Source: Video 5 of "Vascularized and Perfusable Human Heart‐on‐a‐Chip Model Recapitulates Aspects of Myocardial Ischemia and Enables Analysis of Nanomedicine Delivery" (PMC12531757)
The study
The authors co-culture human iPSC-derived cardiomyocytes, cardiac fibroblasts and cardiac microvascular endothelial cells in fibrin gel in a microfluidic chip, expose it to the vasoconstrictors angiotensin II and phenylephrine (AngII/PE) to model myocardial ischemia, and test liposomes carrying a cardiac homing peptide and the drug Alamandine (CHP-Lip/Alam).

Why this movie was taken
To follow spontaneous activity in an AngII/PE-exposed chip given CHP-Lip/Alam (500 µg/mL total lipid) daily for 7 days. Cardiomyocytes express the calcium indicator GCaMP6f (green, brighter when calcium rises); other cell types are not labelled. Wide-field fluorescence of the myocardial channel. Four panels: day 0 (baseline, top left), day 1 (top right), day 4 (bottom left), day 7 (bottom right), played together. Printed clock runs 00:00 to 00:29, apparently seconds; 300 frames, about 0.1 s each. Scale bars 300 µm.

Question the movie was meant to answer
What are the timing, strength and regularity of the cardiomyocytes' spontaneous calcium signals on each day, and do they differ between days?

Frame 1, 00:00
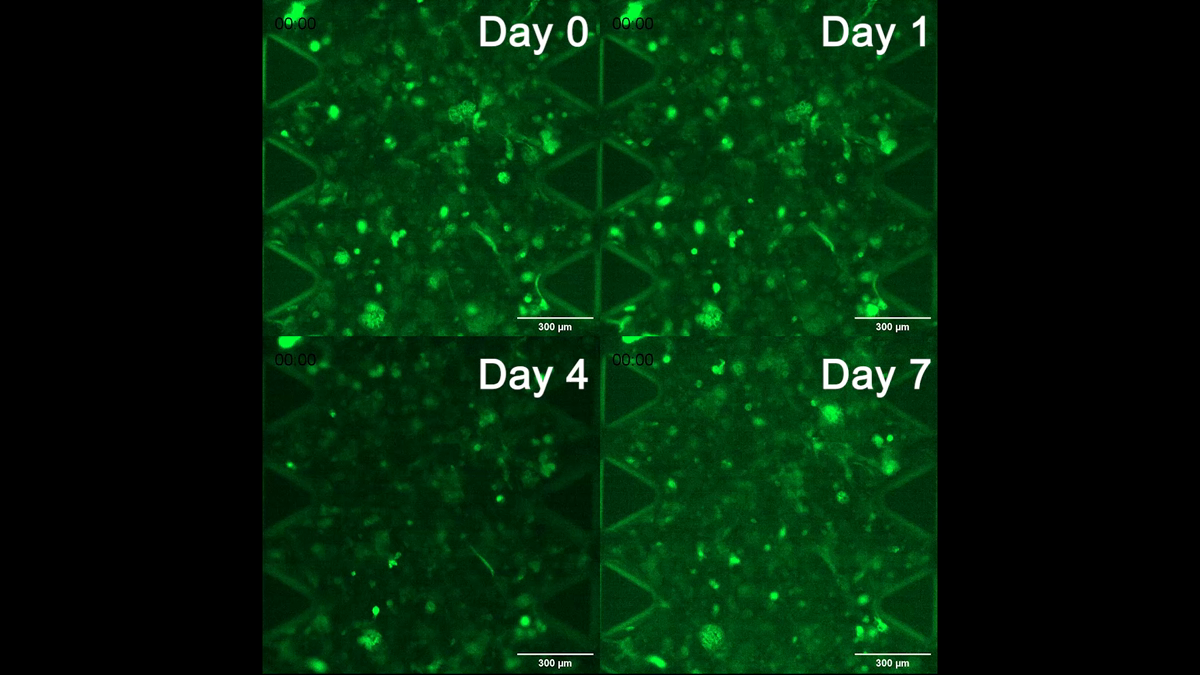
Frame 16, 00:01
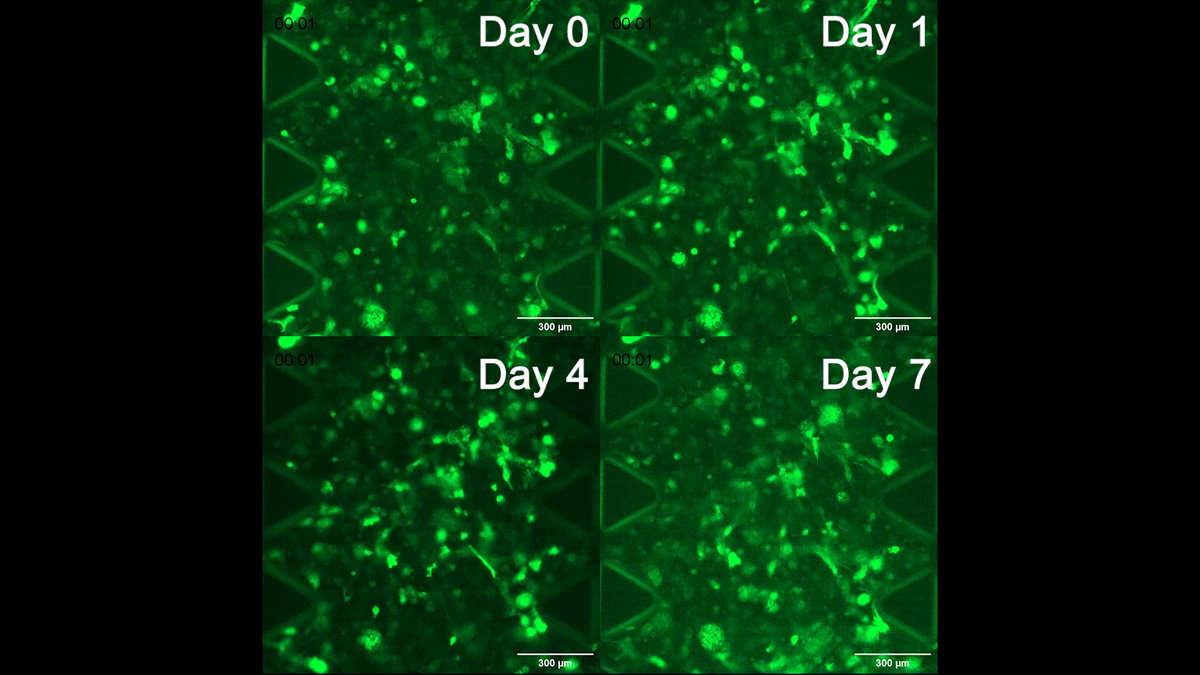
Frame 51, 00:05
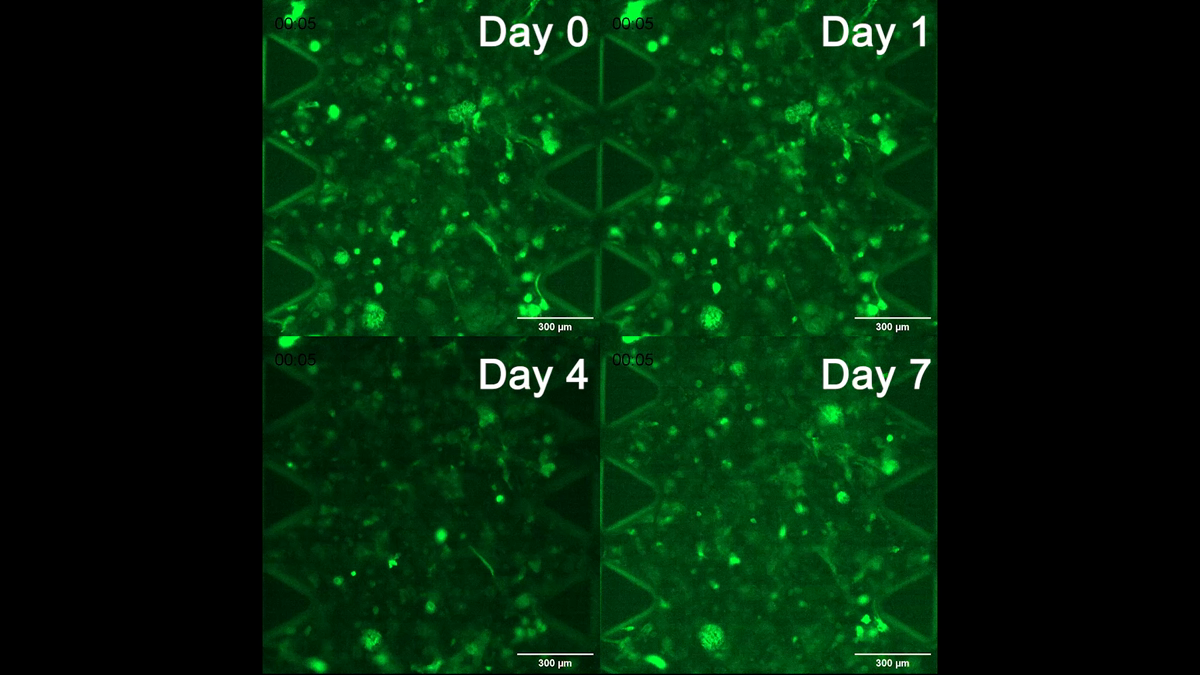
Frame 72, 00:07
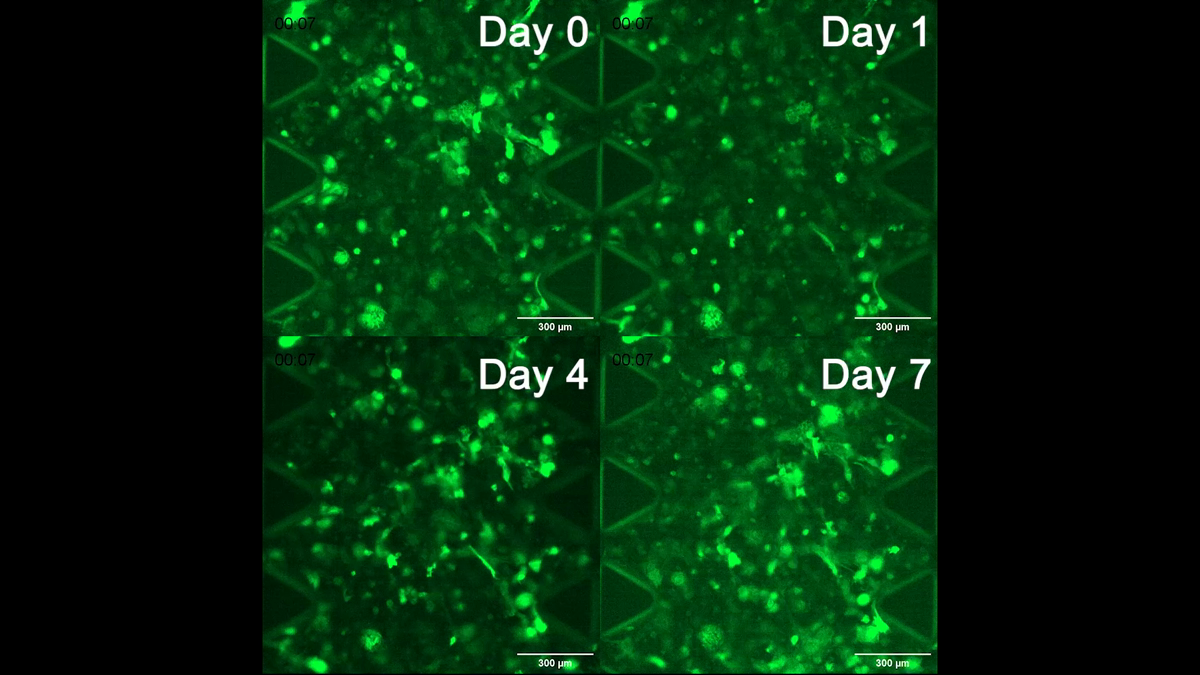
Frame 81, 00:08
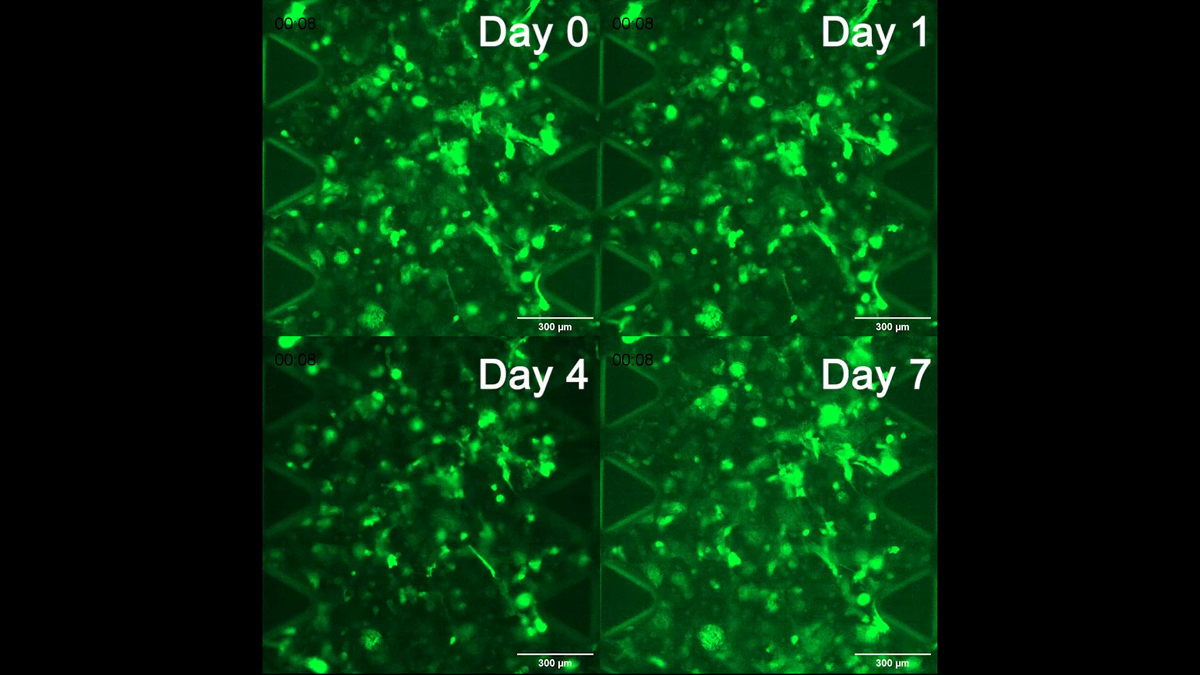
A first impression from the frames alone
All four recordings fire their first network beat within about the first second, as if phase-aligned to the start. Seen: the leading cells first fire at roughly 0.4 to 1.2 s on days 0, 1, 4 and 7, although each cycle lasts 5.5 to 5.8 s and the recordings were made days apart. My rough estimate is that four unrelated phases would fall in such a narrow window about 1% of the time. The lower granular cluster may share this alignment: it fires at 1.2 s on day 7, and stepping its day 1 rhythm back gives about 0.8 s. Inference: either the clips were trimmed to begin just before a beat, or the onset of blue excitation light (or a stage or shutter disturbance) reset or triggered the pacemakers. If light did this, the first beat is partly evoked and should not be counted as spontaneous. Trimming is the simplest explanation.

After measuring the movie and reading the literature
Early first beats probably reflect cutting or luck
In all four clips of this movie the joint heartbeat comes soon after the start, but only 6 of 12 clips across three movies do this and 122 cells beating on their own rhythm show no alignment, so clip cutting or luck fits better than a reset of all cells by the microscope light.

The first reader saw that on all four days the network's first beat comes almost at once. That is correct, in 4 of 4 panels: steepest rise at frames 19, 15, 11 and 15-16, in cycles of about 55-57 frames. Chance would give this about 1% of the time, but the test was chosen after the pattern was seen. It does not generalise: 2 of 4 panels in Video 3 and 0 of 4 in Video 4 start this way, 6 of 12 in all (p=0.12).

The cause is untested; no raw files or timestamps exist here. What can be asked is whether everything was reset. A flash or knock should reach all excitable cells. In this movie 122 units beating apart from the network show no preferred phase at frame 1 (R=0.062, p=0.62), no more than later; a simulated reset gives 0.83. The other two movies agree when pooled, though three single panels there are somewhat high. So alignment is confined to the network, which a person cutting a clip would see. The tissue at frame 1 looks like ordinary late diastole, although that cannot exclude a beat triggered late. On 3 of 4 days the first beat takes the same route as later ones.

The clip is probably an excerpt. Methods imply about 3,000 frames; the file holds 300. An 80% decay of 23-28 frames suits about 10 ms per frame far better than the printed clock, although Figure 6B's treated periods do not match this movie. Figure 6B's kymographs also tend to open shortly before a beat (16 rows, eye-read).

Evidence against cutting: half the panels lack the pattern; frame 1 is slightly dark, as at a true recording start, though compression may do this; and 20 eye-chosen Figure 6B rows with different rhythms tend to start together. Light keeps a small chance, also because day 1's first beat came from another site before that day's longest interval. Pacemaker shifts are recognised in cultures.

I give cutting about 50%, coincidence 40%, light 8%. The source passages read do not discuss first-beat timing; the nearest work used an opsin, and nothing new is shown here. The useful warning is narrow: the start and printed clock of this movie should not be used for timing until raw files are seen.

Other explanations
1. Coincidence, about 40%. For: p=0.011 is post hoc; absent in Video 4, p=0.14 in Video 3, p=0.12 over 12 panels. Against: the Figure 6B clustering, if eye readings hold.
2. Light onset or a disturbance reset or triggered the pacemakers, about 8%. For: day 1's first beat runs from the top while beats 2-5 start lower right, and its following interval is the longest of that day (62 vs 57-58); Figure 6B asynchronous rows start together; frame 1 slightly dark. Single panels where independent-unit R at frame 1 matches or exceeds later values: Video 3 day 1 R=0.37 (n=21), Video 4 day 4 0.21 (n=29, later max 0.16), Video 4 day 7 0.35 (n=22, later max 0.29). Against: pooled units unaligned in 3 of 3 movies (n=122, 86, 107; p=0.62, 0.54, 0.32); mean phases differ between panels. If frame 1 is not light onset, this test says nothing about light, but light then cannot explain alignment to the clip start. A network-only effect is not excluded.
3. Panels copied or shifted from one another, under 2%. Day 0 and day 1 register at zero shift, yet best frame differences are 7.4-10.7 grey levels against 5.3-6.6 within day 0.

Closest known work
Nearest: PMC12900431 (opened), phase response curves of hiPSC cardiomyocyte spheroids; blue light through ChR2-expressing HEK cells resets or triggers beats. Same: light-timed beats in human cells. Differs: an opsin is used; none here. Left as new: nothing shown. PMC9135279 (opened): pacemaker translocation between beats, the ordinary kind of event behind the day 1 route change. PMC8446431 (opened): spontaneous hiPSC-CM activity under red light; blue light paced only HL-1 cells with sufficient opsin. PMC5570338 (abstract only): infrared laser pacing of human cardiomyocytes. Five searches on light and one on pacemaker shifts or fewer gave no report of imaging light setting first-beat latency in GCaMP hiPSC cardiomyocytes.

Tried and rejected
Dim first frame as lamp onset: 8 of 8 pillar patches and quiet pixels in 10 of 12 panels are darker at frame 1, but steps are small (main movie -0.27, +0.45, -0.01, +0.32 grey levels), bright pixels do not scale, and sharpness alternates between frames as in compressed video; left undecided. Copied panels: rejected. Reset of independent units: none pooled; an earlier attempt gave no output. Day 1's different first route is real in the maps but is a single event.

